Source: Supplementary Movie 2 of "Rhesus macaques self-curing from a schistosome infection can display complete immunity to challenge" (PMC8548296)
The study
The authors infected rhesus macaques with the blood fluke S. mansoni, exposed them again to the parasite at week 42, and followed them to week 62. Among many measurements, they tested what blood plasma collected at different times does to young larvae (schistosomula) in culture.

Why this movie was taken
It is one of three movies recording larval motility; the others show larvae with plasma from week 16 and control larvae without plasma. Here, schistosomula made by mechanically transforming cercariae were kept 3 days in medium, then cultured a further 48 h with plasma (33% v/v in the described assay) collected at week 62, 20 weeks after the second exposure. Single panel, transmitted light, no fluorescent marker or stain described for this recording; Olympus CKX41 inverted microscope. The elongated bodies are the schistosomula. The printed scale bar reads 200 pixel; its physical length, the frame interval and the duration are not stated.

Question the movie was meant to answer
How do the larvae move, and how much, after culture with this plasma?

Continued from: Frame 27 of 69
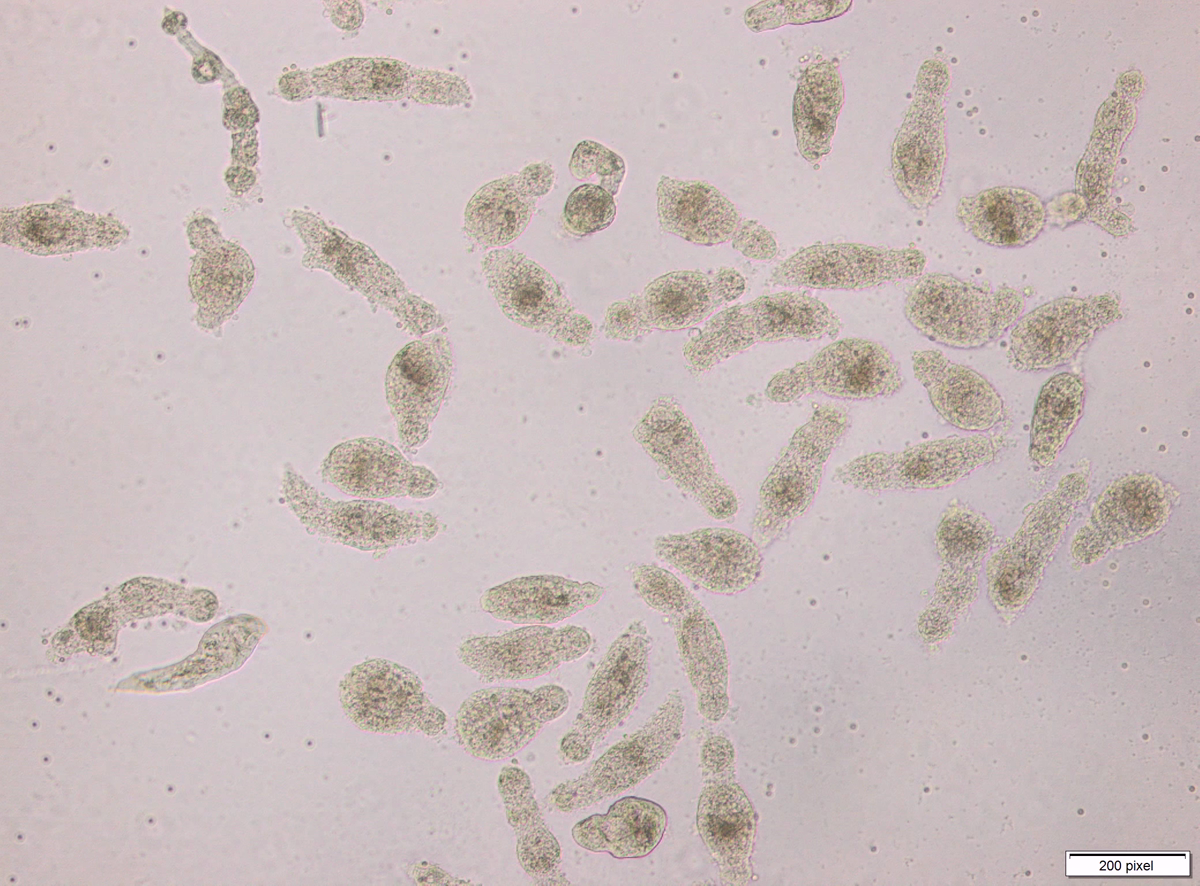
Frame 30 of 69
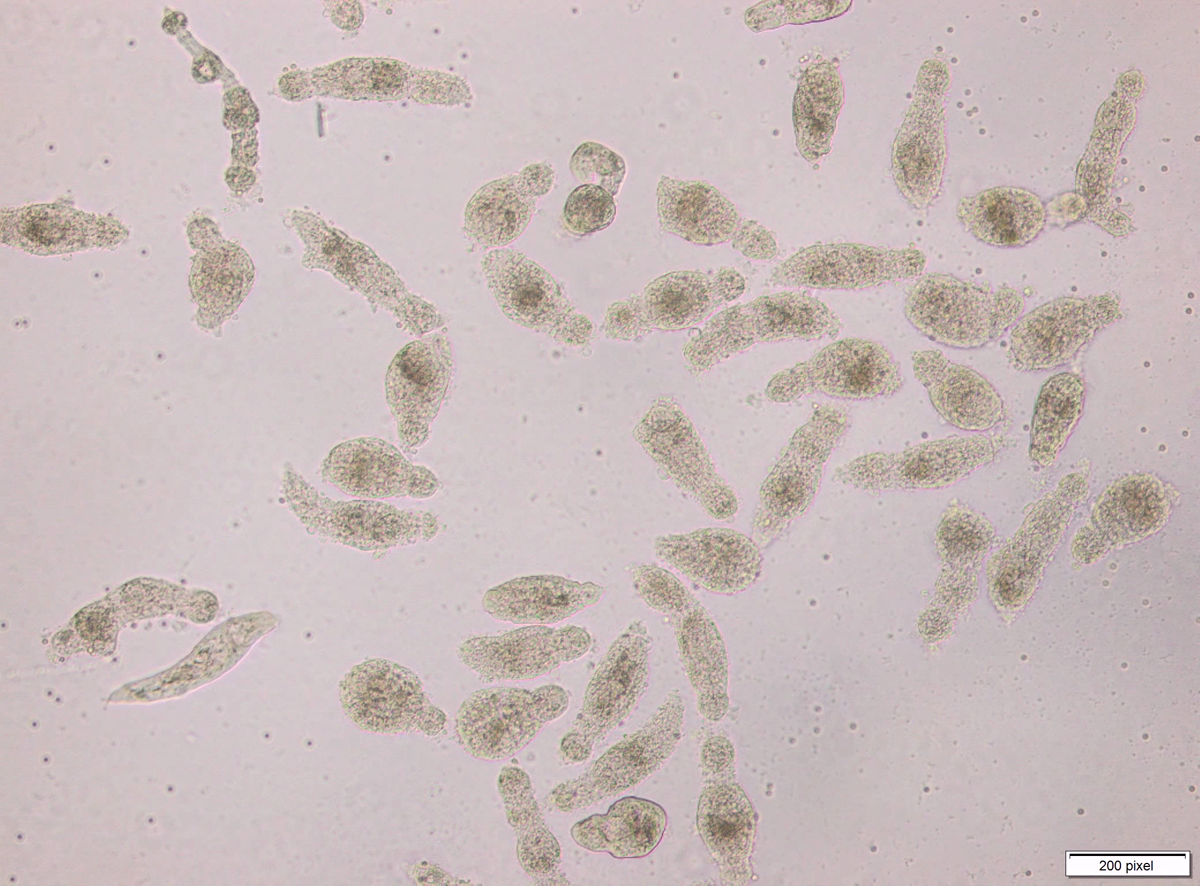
The translucent larva lengthens strongly by emptying the club, so the whole body becomes a slender spindle. The club narrows steadily and its tip reaches farther out with a blunt end, while the former waist fills with granular tissue. The circular muscle squeeze has probably spread from the cap through the club, driving some fluid and soft tissue back into mid-body as longitudinal muscle yields and lets both ends extend. The opposite tip also reaches out a little and swings away from the granular neighbour, so the larva stretches about its middle and still does not crawl.

This second lengthening supports repeated, coordinated contraction, though two rounds cannot establish a regular rhythm. A pale patch behind the blunt tip may be tissue spread thin by the stretch; no sucker is resolved.

The folded larva moves in the same interval: its free limb dips slightly toward its rounded half, which itself stays put. A fixed half with a moving limb cannot be drift, so this larva probably still has working muscle, although its stroke is tiny beside the mover's. The rough-edged larvae remain still.

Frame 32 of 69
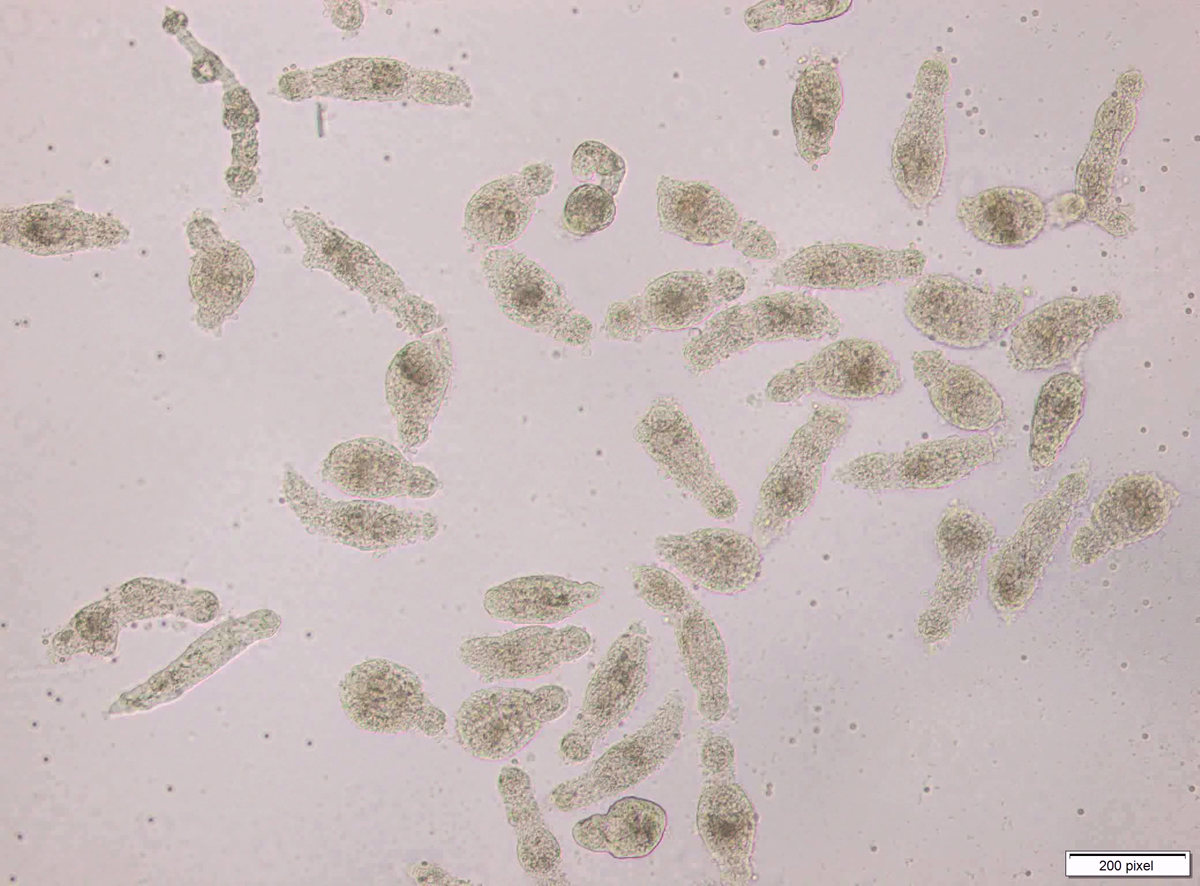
The translucent larva evens out its bend and stretches slightly further, to the longest it has been in this recording. Its blunt end rounds a little while the pointed end keeps swinging away from the granular neighbour, and the spindle becomes a nearly even tube. Longitudinal muscle on the inner flank has probably let go, bringing tension on the two sides back into balance, while circular muscle keeps the body slim.

The blunt end now forms a small rounded knob with a slight neck, and granular tissue replaces the pale patch behind it, which fits a patch thinned by stretch rather than a fixed organ. Fluid and soft tissue have probably begun moving back into this end. The larva held a similar straight, knobbed shape in its first lengthening, so it is returning to a posture within a repeated cycle, still without crawling. The folded larva's limb swings part of the way back, and the rough-edged larvae remain still.

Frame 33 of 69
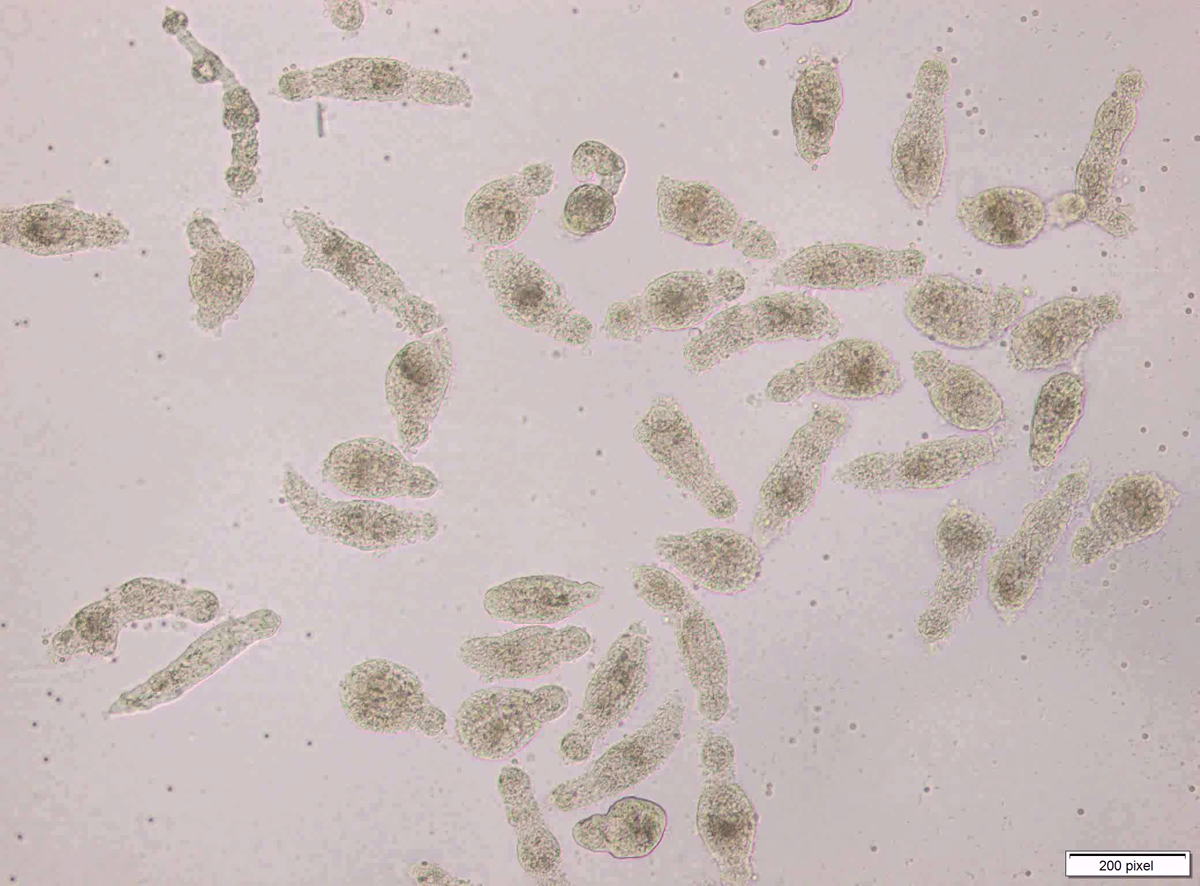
The translucent larva shows no visible change in this step: it keeps the same straight tube, the same small knob at its blunt end and the same pointed tip, and the granular tissue inside sits where it was. This is not evidence of a muscular hold at full stretch, because the image is a near copy of the one before it, and such copies recur every fifth frame across the whole field. The refilling of the knobbed end that I suggested last time therefore could not have shown any progress here.

For the same reason the unchanged outlines of the crowded, rough-edged larvae add nothing to the case for paralysis or death; that case rests on the intervals in which the active larva moved and they did not.

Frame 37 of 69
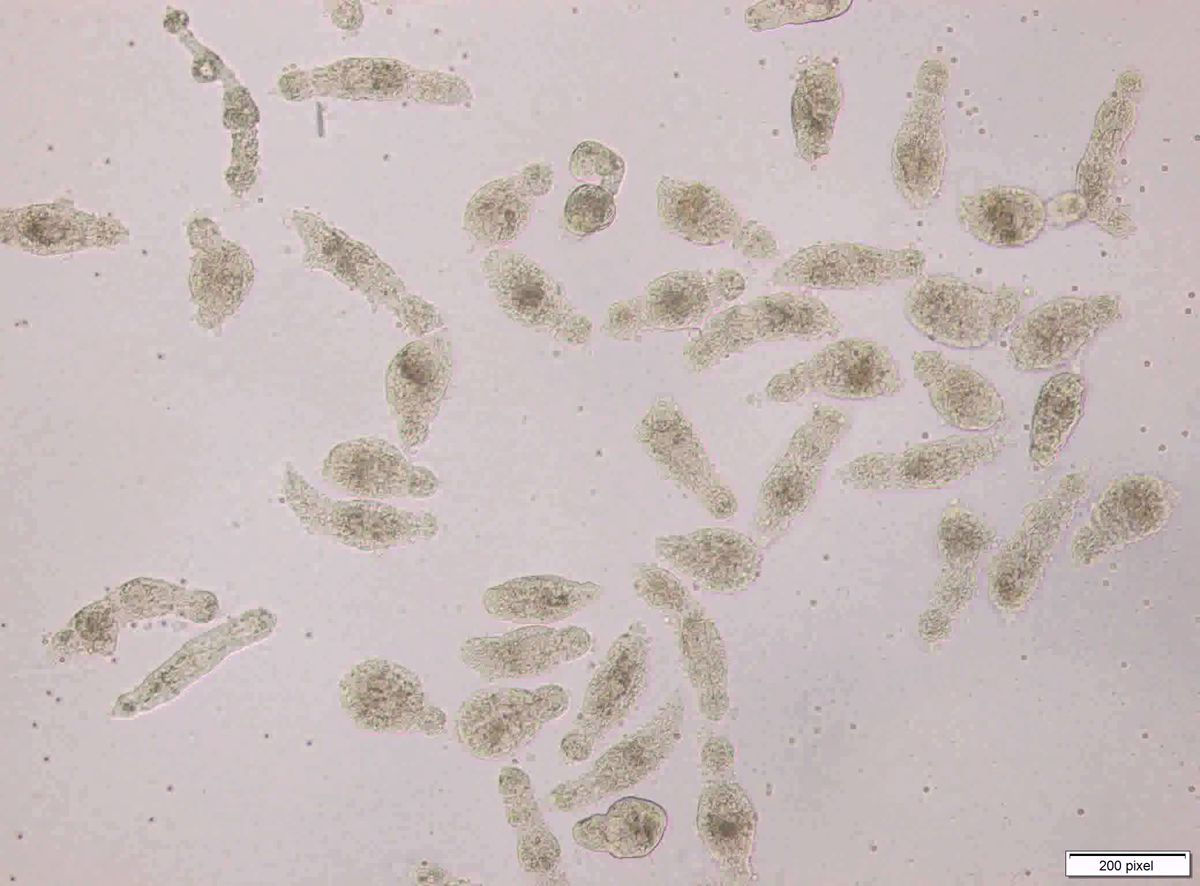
The translucent larva starts to shorten, drawing in both ends in turn. The knobbed end retreats slightly first. Dark granular material then gathers behind the pointed tip, and finally that tip pulls back and rounds into a small blunt cap filled with it. The body loses about a twentieth of its length, more slowly than it had stretched. Longitudinal muscle is probably beginning to contract along the body, and a shallow dip behind the knobbed end suggests circular muscle tightening there and sending some fluid and soft tissue toward the opposite tip.

This corrects my suggestion that the knobbed end was refilling: the filling appears at the other end. Because a dark-filled cap has now formed at each end, it cannot mark the head either. The larva still gains no ground. The granular neighbour and the rough-edged larvae keep their outlines, and their softer grain is probably compression.

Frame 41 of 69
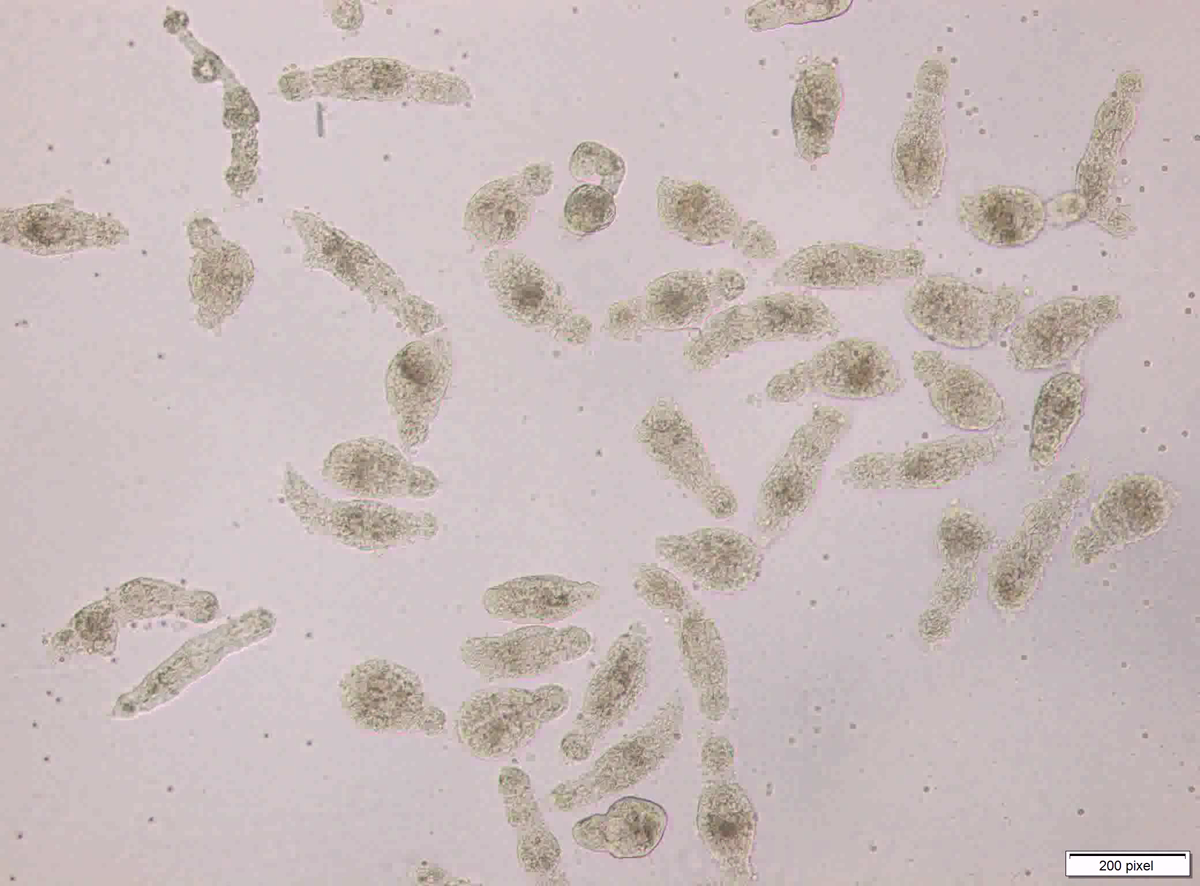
The translucent larva nearly pauses in its shortened posture. Its length hardly changes, both ends stay in place and the trunk behind the dark-filled cap widens only slightly, while a clear neck still sets the cap off from the trunk. Inside, granular material keeps shifting a little and the tissue between trunk and knobbed end stays pale, so the body wall is not completely idle. Longitudinal muscle is probably holding tension rather than shortening further, with a tight ring of circular muscle persisting behind the cap. The pale stretch fits my earlier suggestion that soft tissue had moved away from the knobbed end.

A crease behind a cap came before both earlier lengthenings, but at the other end, so whether this neck starts another wave is open. The larva still does not crawl. The granular neighbour and the other larvae, including the rough-edged cluster nearby, keep their shapes; slight changes in their grain fit compression.

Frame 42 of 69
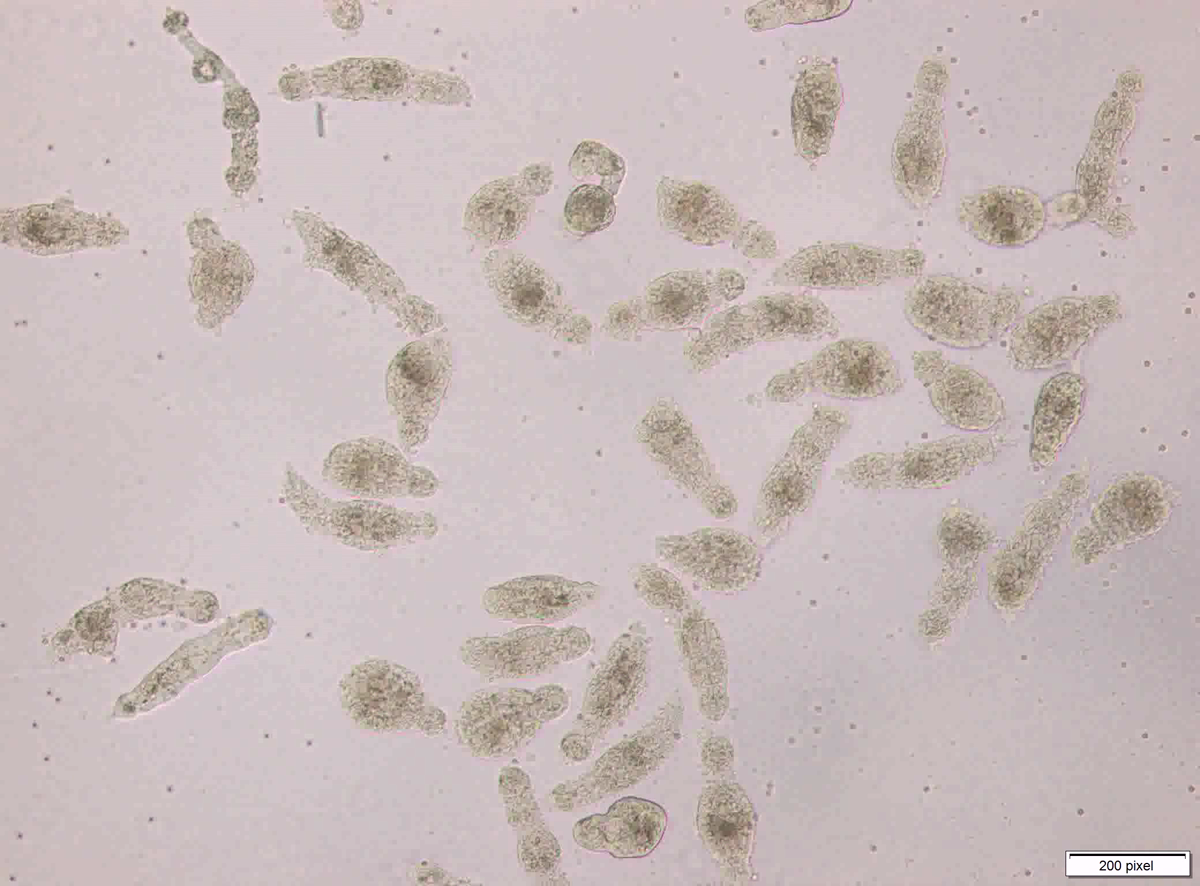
The translucent larva resumes shortening, drawing in its knobbed end slightly, and its trunk thickens a little toward that end. The middle bulges into a shoulder on the flank facing the granular neighbour, and a waist separates it from the knobbed end, which turns squarer, with darker material inside. Longitudinal muscle is probably contracting while circular muscle yields around the trunk and tightens at the waist, trapping some fluid and soft tissue in the knobbed end. That end is therefore no longer simply emptying, as I had suggested earlier.

The waist between two broader regions recalls the larva's shape at the start, which fits a return through the same cycle. The opposite, dark-filled cap stays in place and has not launched a new lengthening. The other larvae keep their outlines; compression still coarsens the image, so fine internal detail in the moving larva is unreliable.

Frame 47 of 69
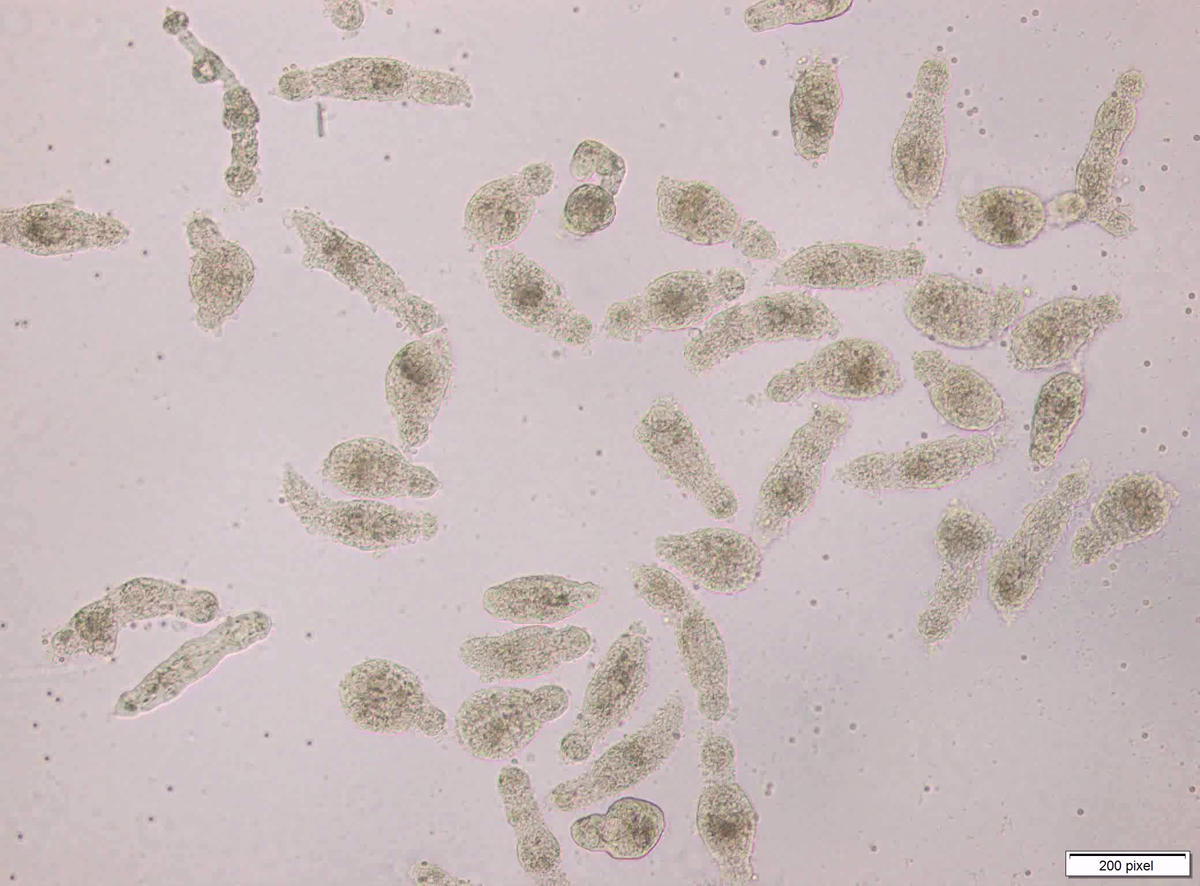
The translucent larva is in a quiet phase: it shortens only slightly, its trunk stays almost the same width, and its knobbed end changes from square to rounded in front of the same shallow waist. Longitudinal muscle probably keeps modest tension with little redistribution of fluid. The dark-filled cap hardly moves, so its neck has not so far launched another wave as the creases at the other end did. Fine lengthwise lines inside the trunk could be folds or muscle fibres, but the sharper video refresh here may simply reveal them.

The clearest new event is in the short, pear-shaped larva with the smooth outline. Its broad end draws in and flattens while its narrow end pushes out, and the dark granular mass inside shifts the same way. The shift is only a few per cent of its body, but nearby debris and the rough-edged larvae stay put, so the larva is probably squeezing its broad end rather than drifting. A second kind of survivor is therefore present: alive and contractile, but slow and weak. The granular neighbour keeps its outline.

